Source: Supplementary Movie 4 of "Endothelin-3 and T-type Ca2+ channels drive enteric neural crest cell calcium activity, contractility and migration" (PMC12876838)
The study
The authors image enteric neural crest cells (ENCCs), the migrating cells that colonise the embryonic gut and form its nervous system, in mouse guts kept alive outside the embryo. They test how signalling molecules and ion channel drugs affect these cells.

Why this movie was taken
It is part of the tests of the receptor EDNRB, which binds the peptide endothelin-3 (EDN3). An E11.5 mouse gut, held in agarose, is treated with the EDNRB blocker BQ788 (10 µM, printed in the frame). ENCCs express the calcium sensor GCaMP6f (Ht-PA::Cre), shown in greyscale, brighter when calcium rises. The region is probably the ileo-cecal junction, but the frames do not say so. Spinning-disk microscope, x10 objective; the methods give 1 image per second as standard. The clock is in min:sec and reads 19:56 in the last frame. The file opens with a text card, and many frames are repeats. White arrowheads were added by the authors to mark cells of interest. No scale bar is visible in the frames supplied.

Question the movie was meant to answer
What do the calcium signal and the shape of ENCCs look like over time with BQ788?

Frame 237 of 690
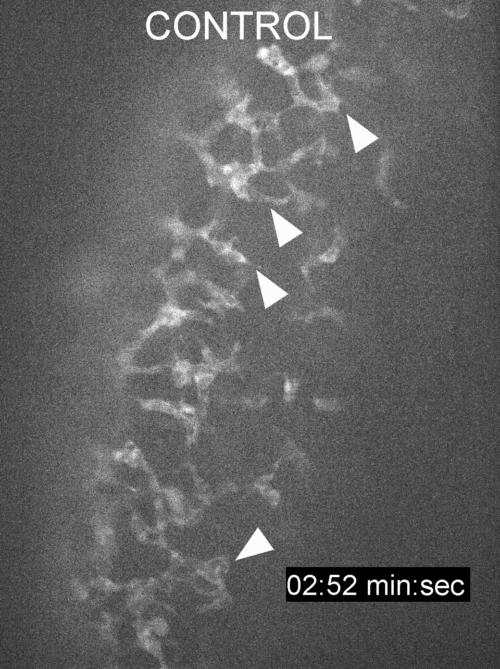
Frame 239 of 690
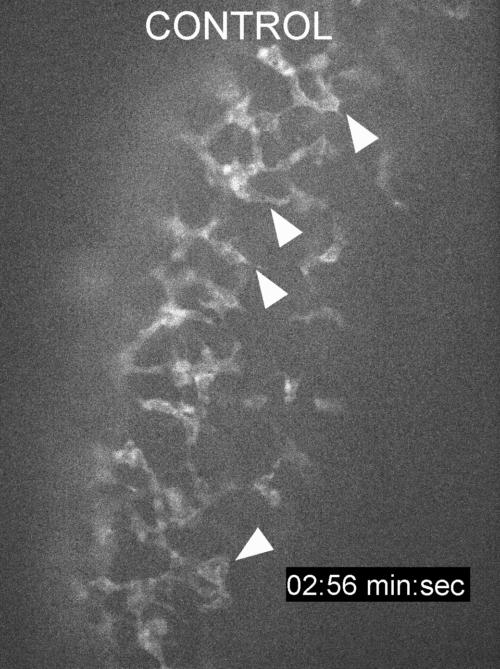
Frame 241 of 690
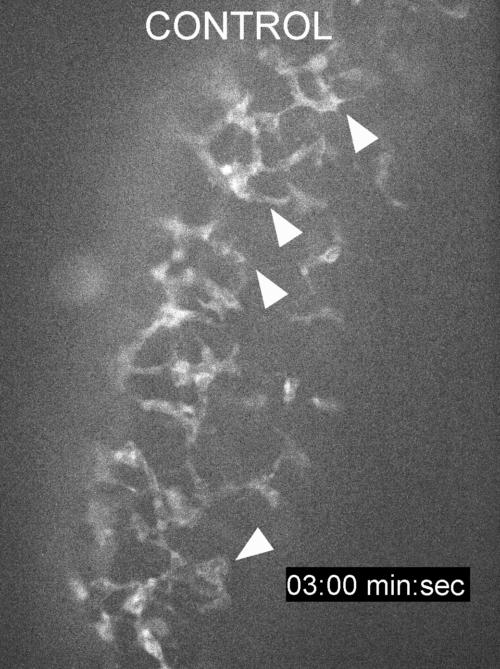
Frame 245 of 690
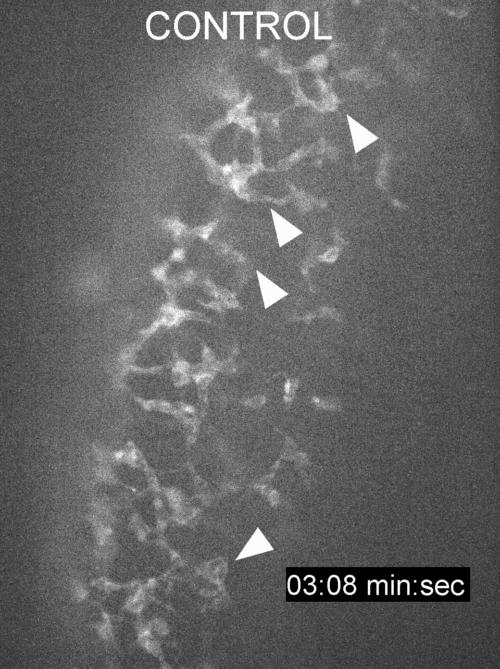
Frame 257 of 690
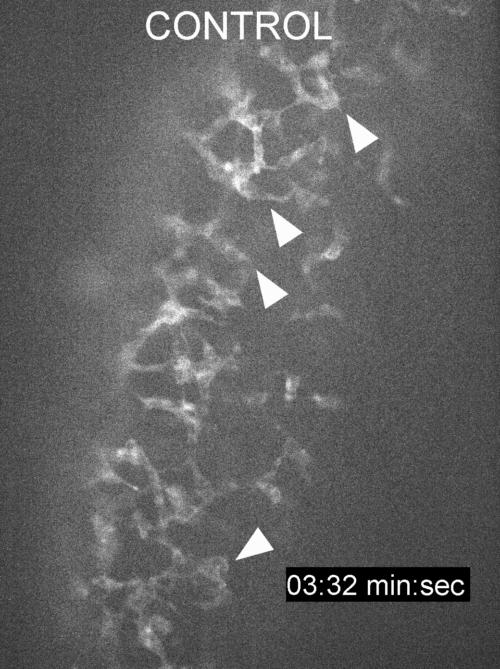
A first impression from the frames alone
The most regular control cell appears to stop firing after the BQ788 label. Seen: this cell fires strongly at 00:12, 01:28-01:32 and 02:52, and cells at the same end fire again around 03:36-03:52. No comparable flash appears there in the BQ788 frames shown, and my notes record none. Other cells, including the rounded body at the nearby junction (17:00-17:12), still fire strongly. Inference: repetitive firing at about 80 s intervals may depend on steady EDN3/EDNRB drive, while sporadic firing has another trigger. The drop from about six to two transients per minute could then be loss of a class of repetitive cells rather than uniform slowing. Focus drift at the edge of the network, or a limited lifetime for such a run, could also explain it.

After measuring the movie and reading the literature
Busiest cell fires once more, then goes quiet
One gut-colonising cell that flashed with calcium about once a minute did not stop when the endothelin-receptor blocker was labelled: it flashed once more, between the still frames first examined, then stayed quiet, which one cell cannot tell apart from the general fading the authors already report.

The question was whether the most regular cell in this gut stops firing when EDNRB is blocked, and whether that reveals a class of endothelin-dependent repetitive cells. The decisive test, a long vehicle-treated recording with single-cell traces, was not available, so cause is untested here and every statement about the cell is n = 1.

The control half holds. The upper-left arm of the Y by the first arrowhead flashes at 0:12, 1:28, 2:52 and 3:48, far above noise, and its two ROIs are the only ones of 71 sites with four control events.

The drug half does not hold as written. The cell fires again at 5:44-5:56, after the BQ788 label, the tip leading and the base following. The stills supplied, at 5:28 and 6:08, straddle it. A weak rise follows near 8:44, then nothing to 19:56, apart from about two minutes that the clock skips. That silence is genuine: the cell stays visible, drift is under half a pixel, and the adjoining arm flashes at frame 605.

Is it silenced more than others? The answer depends on how its control rate is read. At face value, 4.4-6.2 events were expected and one came (P 0.014-0.058), and the absence of any site with three flashes in a BQ window is also unlikely at the two lower thresholds. These results go against my reading. But at 15 grey levels the control counts of 70 sites are no more variable than random firing at one shared rate (variance 0.72, mean 0.70). Allowing for that, about one event is expected for this cell, and the absence of runs is unsurprising (P 0.10-0.74). Seven of the ten other busy sites still fire, at a rate ratio of 0.18 against 0.22 for one-event sites. Picking the busiest cell and watching it slow is partly regression to the mean.

Endothelin tone may influence repetition: in one run with 1 nM EDN3, 33 of 67 sites fired four or more times in 6.6 min. Supplementary Fig. S5d already plots a lower frequency in regions that stay active under BQ788, and Fig. S11b shows the same with NFA, so that drop is not special to EDNRB.

The paper reports the fading (Fig. 2d), shows no DMSO effect (Fig. S7) and captions this movie 'gradual fading'. What is left as new is one cell's time course. My reading, at about 70%, is an ordinary example of the published effect; a selective loss of repetitive cells is not excluded, at about 10%.

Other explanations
(1) EDNRB block selectively removes a class of repetitive cells: about 10%. For: the face-value tests above; near-regular 76 and 84 s intervals; repeated firing in EDN3 1 nM (33 of 67 sites), although the windows differ in length and 10 nM gave 33 of 84. Against: one cell; it fired after the label; 7 of 10 other sites with at least 2 control events still fired; no overdispersion among 70 sites at 15 grey levels (variance 0.70 for mean 0.57 at 20 hints at some). Relaxed to 10 grey levels, 2 sites made three events within about 4 min under BQ788.

(2) The run would have ended without drug: about 17%. For: in untreated segments sites with two first-half events had second-half ratios mostly 0.4-0.6, and some fell silent (2 of 6, 2 of 7, 6 of 35). Against: all 3 sites (two of them this cell) with two events in the first half of this control went on (mean 1.67); one Z944 control segment had ratio 0.98 (n = 3). Untested over 14 min without drug.

(3) Focus drift, label cover or bleaching: about 3%. Against: drift below 0.5 px, cell visible below the label, neighbouring flash at frame 605. A slight late loss of sharpness and contrast is present.

(4) Fewer triggers from neighbours: a possible contributor, untested. The 3:36-3:52 and 5:44-5:56 flashes coincide with several neighbours.

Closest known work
PMC12876838 (source; opened; figures above): the nearest result. Same drug, tissue and sensor; reports the fading and, in Fig. S5d, lower frequency in regions that stay active. Left over as new: only the time course of one cell, including its post-label flash at 5:44-5:56.
PMC11363105 (opened): same laboratory and sensor, spontaneous E11.5 activity that resists tetrodotoxin; the passages read do not test EDNRB or cell classes.
PMC4370736 (abstract only): ion channel expression in ENCCs.
Hao et al. on purinergic ENCC waves: known only as described in the source paper; not returned by the searches.

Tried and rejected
Focus drift, label cover and bleaching as the cause of silence: rejected.
Global jump at frames 241-247 (+6.5 grey levels field-wide): treated as artefact and excluded from site counts.
A site at x 330, y 250 seemed to fire every 80-88 s under BQ788; frames showed two abutting cells alternating, so it was not used as a counterexample.
3D-component event counts (311) split single flashes and were not used for rates.
In other movies, sites were chosen by activity over the whole segment, which inflates the row with no first-half events (ignored). Sites are not proven single cells.
The earlier Poisson estimates (P 0.06 and 0.17) are superseded by the allocation tests of a check, which bracket them.

